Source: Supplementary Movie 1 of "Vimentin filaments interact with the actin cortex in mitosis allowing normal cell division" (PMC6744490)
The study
The authors express full-length vimentin, or vimentin shortened at its C-terminal tail, in cultured human cells, and test what the tail domain does for the organisation of this intermediate filament protein in interphase and in mitosis.

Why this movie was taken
It is one of two films of cells given full-length (wild-type) vimentin, the reference for films of cells given tail-truncated vimentin. The cells are SW13/cl.2 human adrenal carcinoma cells, which have no cytoplasmic intermediate filaments of their own. They were transfected with a plasmid making untagged wild-type vimentin and, as a separate protein, a red fluorescent protein (red is not shown here), plus a tracer amount of GFP-vimentin wild type. Single panel: DIC in grey overlaid with GFP-vimentin in green. Cells without green have no detectable GFP-vimentin. Live time-lapse at 37 °C, one image every 15 min; the printed clock (h:min:s) runs from 0 to 1 h 30 min. No scale bar in the movie.

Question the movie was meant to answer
How do cells expressing full-length vimentin behave through mitosis, and where is the vimentin signal over that time?

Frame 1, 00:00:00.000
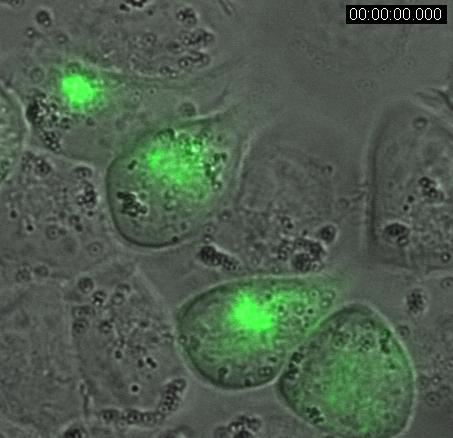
Vimentin assembles from rod-shaped dimers, through tetramers, into 10-nm filaments that normally spread through the cytoplasm from around the nucleus. SW13/cl.2 cells have no cytoplasmic filaments of their own, so any network here is built from the introduced protein, with GFP-vimentin as a sparse tracer of the untagged pool. When other cells enter mitosis, kinases such as CDK1 phosphorylate mainly vimentin's head domain, and the network is remodelled to differing degrees: it may disassemble, or persist around the spindle or near the cortex. The tail is a candidate site for contacts with other structures, including actin, and these full-length cells set the baseline for removing it.

At the start, expressing cells hold vimentin in different states. A flat cell and one of the lower pair concentrate it in a compact mass, probably juxtanuclear, and the latter also has a fainter, finely textured cytoplasmic pool. Its neighbour has no such mass, only weaker signal throughout the cell body. The central cell, similar in size to the lower pair, carries a looser, granular patch on one side and little signal at its smooth, curved margin. Its compact outline, and those of the lower pair, could reflect mitotic rounding or just weak spreading; I see no clear metaphase plate, separating chromosomes or furrow, so none can yet be staged.

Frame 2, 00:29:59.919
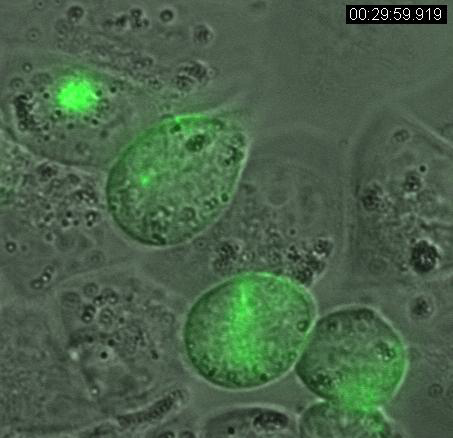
The expressing cells are reorganising vimentin over this half hour as at least one divides, which favours mitotic rounding over the weak spreading I allowed earlier. The lower-right cell is now smaller and joined, at a neck about half its width, to a second vimentin-containing body, most simply cytokinesis. Its strongest signal lies inside the larger visible body, just short of the neck, and thins out through it. Its neighbour has retracted its tapered end and rounded up; its compact mass has given way to a narrow band spanning most of the cell, with finer signal elsewhere and a thin bright stretch at the margin. No furrow is visible there, so the band may lie at the future division plane, but I cannot confirm that.

The central cell has lost its granular patch, leaving dispersed signal, one small focus and a brighter stretch of edge. Its total signal hardly falls, so vimentin is redistributed rather than lost. Mitotic phosphorylation probably loosens these assemblies, although SW13/cl.2 cells stably expressing vimentin are reported to keep filaments in mitosis and move them to the cortex (PMC9235546). The edge signal fits some cortical association, but this overlay cannot separate filaments from soluble subunits. The flat cell keeps its compact mass, so dispersal is not general.

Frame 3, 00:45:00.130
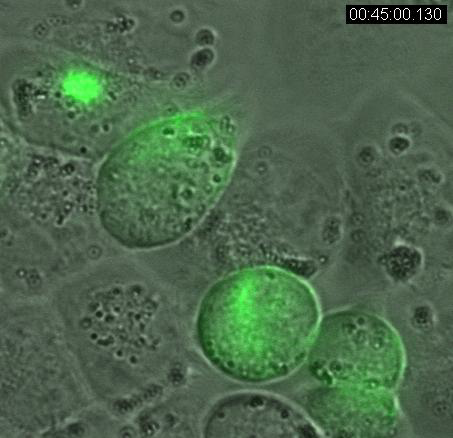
The dividing pair appears to be moving from furrow ingression toward close daughter contact: the two bodies now press together along a broad, flattened boundary instead of a narrower neck. Vimentin no longer forms the compact enrichment beside the constriction; both daughters carry it, with the strongest signal now just beyond the boundary, in the lower one, and a thin cortical stretch in the upper. Both therefore seem to inherit vimentin, though I cannot tell whether abscission is complete.

The rounded neighbour is now almost spherical but has no furrow. Its vimentin band persists, as bright as before but about 40% wider, so wild-type vimentin need not disperse completely during rounding. Signal also lines part of one side of its margin, no stronger than 15 minutes ago, so vimentin is not visibly shifting from the band to the cortex over this interval. Without a DNA marker, the band's relation to the spindle or division plane remains open.

The central cell has lost its focus and gathered signal beneath one margin, with streaks toward its tapered end, probably cortex-associated assemblies. That still-tapered shape leaves its mitotic state doubtful. The flat cell's mass remains compact.

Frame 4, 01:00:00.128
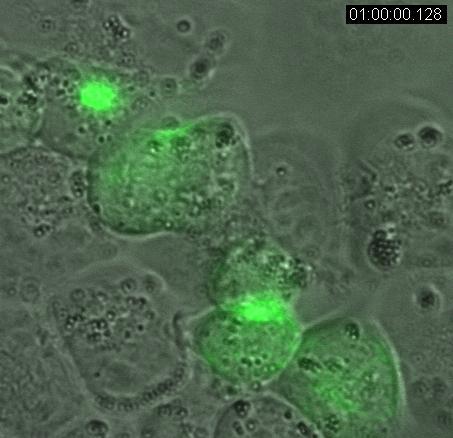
The rounded neighbour has gone through furrowing within this 15-min interval: the sphere is now two vimentin-containing bodies meeting at a constriction, with the strongest signal packed between them. In the first pair the enrichment lay just to one side of the neck; here it fills it. The ingressing actomyosin ring probably gathers vimentin there, by sweeping filaments together or through cortical attachment. In other cells, Aurora B and Rho-kinase phosphorylate furrow vimentin to help split the network, and blocking mitotic phosphorylation leaves a filament bridge between the daughters (PMC3861614). The earlier band ran roughly along the new division axis, which weakens my suggestion that it marked the division plane, unless the cell rotated.

The central cell has broadened, and vimentin is concentrated at a dent in its upper margin, with a shallower concavity opposite. This could be early furrowing, but a shape change without division remains possible. Signal is already stronger in the half nearer the flat cell.

Where the first pair met, the boundary has vanished and one spreading outline covers much of the ground both bodies occupied, with a coarser internal vimentin mesh, probably network reassembly. One daughter may have spread while its sister was displaced or overlapped; furrow regression would look similar. The flat cell's mass stays compact.

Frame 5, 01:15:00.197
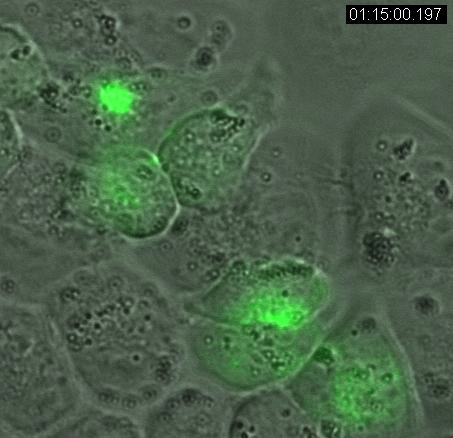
The central cell has divided, so the dent I hesitated over was most likely an early furrow: two bodies now abut along a curved boundary where one broad cell lay 15 minutes ago. Its incomplete rounding was therefore no argument against mitosis. The vimentin gathered at the dent has shrunk to a small bright spot at one end of the new contact, probably a cortical remnant of furrow-associated vimentin. The left daughter holds most of the internal signal, while the right one, weaker and mostly edge-labelled, is extending a thin protrusion, so inheritance looks unequal, although focus and cell thickness could exaggerate this.

The second pair has flattened against each other. Their furrow-packed vimentin has loosened into a coarse patch mainly in the upper daughter, beside the boundary, again suggesting uneven partitioning. Abscission cannot be judged in either pair.

The spreading daughter of the first pair now collects its mesh more centrally, consistent with rebuilding an interphase network. The flat cell's mass remains compact.

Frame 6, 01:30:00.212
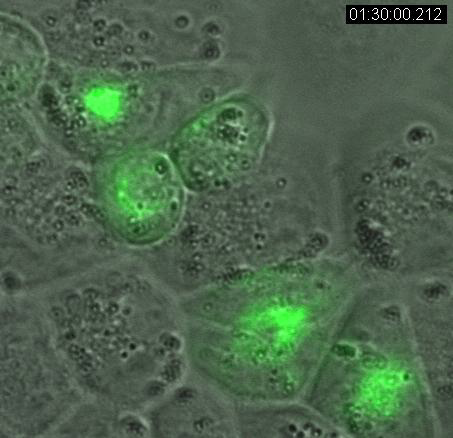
The earlier dividers are rebuilding interphase organisation as they flatten, gathering vimentin inward. The spreading daughter of the first pair has condensed its mesh into a brighter, compact mass, approaching the flat cell's unchanged pattern. Dephosphorylation probably permits reassembly, while dynein-driven transport, known to move vimentin inward in other cells, may help collect it.

The second pair has spread into a flat, angular outline with only part of its boundary visible. Its vimentin forms a bent mass, still mainly on the upper daughter's side, whose bright lower arm lies where the boundary can no longer be followed. Fainter mesh does appear beyond the visible stretch of boundary, so both daughters probably hold some vimentin, unevenly shared. Overlap, a persisting connection or failed abscission all remain possible.

The central pair lags: both daughters remain rounded, and the contact-end spot has faded. The left daughter's vimentin now curves around a clearer interior, probably the re-forming nucleus; the right stays weaker, at about half the left's signal, with some along one side. Its thin protrusion, absent before the division was evident, has largely withdrawn, so it was probably a brief membrane extension as the daughter began to respread.

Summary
Vimentin forms a remodellable filament network: mitotic phosphorylation probably loosens it, and dephosphorylation lets it reassemble in the daughters. At 0:00, four prominent expressing cells held it as compact masses, a granular patch or a dispersed pool. Three of them divided. The first was constricted at 0:30, with vimentin enriched just inside one body beside the neck; its daughters pressed together by 0:45. Its neighbour rounded by 0:30, replacing its compact mass with a narrow band plus dispersed and marginal signal, kept the band at 0:45, then furrowed by 1:00 with vimentin packed at the constriction. The central cell dispersed its patch by 0:30, gathered vimentin along one margin at 0:45 and at a probable early furrow at 1:00, and was two bodies by 1:15. Afterwards vimentin moved inward: in the first pair's visible cell it went from mesh at 1:00 to a compact mass at 1:30, while the central daughters were still rounded. The flat, non-dividing cell kept its compact mass throughout, so the remodelling went with division rather than elapsed time, though this is a single comparison cell.

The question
The movie answers it partly. Cells with full-length vimentin rounded to differing degrees, furrowed and formed paired bodies, three times in 90 minutes. Vimentin loosened and partly reached the cell margin during rounding (0:30, 0:45), concentrated at or beside constrictions (0:30, 1:00), appeared in both daughters, and gathered centrally as cells spread (1:15, 1:30). SW13/cl.2 cells stably expressing vimentin are reported to keep filaments in mitosis and move them to the cortex (PMC9235546); here cortical signal was patchy, and substantial internal vimentin remained, including the band. Without DNA or actin markers, stages, spindle position and true cortical attachment stay uncertain; with frames 15 min apart, and 30 min for the first step, so do durations. Abscission was never shown. A role for the tail cannot be judged from this film alone. In one companion film of vimentin(1-411), the mass stayed compact through rounding and ended in one daughter, a contrast that needs counts of cells.

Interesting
Vimentin filled the constriction in one division, lay just beside it in another, and sat at a probable furrow in the third. The ring may sweep filaments inward or bind them. I am confident of the enrichment, unsure of the cause. Rapid confocal imaging with an actin marker, plus blebbistatin added after furrow onset, could test it.

The rounded neighbour's band, at 0:30 and 0:45, lay roughly along its later division axis. It could be a spindle-associated assembly, or a plate-aligned one in a cell that then rotated. This is one cell, so confidence is low; imaging tubulin and DNA in three dimensions would decide.

The first pair's boundary vanished by 1:00, and the second pair's could not be followed beneath its bright mass at 1:30. Furrow regression or a persisting bridge could do this, as could overlap or a sister leaving view. The central daughters differed about twofold in signal, a bias already present at the furrow stage at 1:00, suggesting unequal inheritance, although focus and thickness are alternatives. Confidence is low in each. Longer imaging with membrane and DNA markers, and summed three-dimensional vimentin intensity per daughter, would test both.

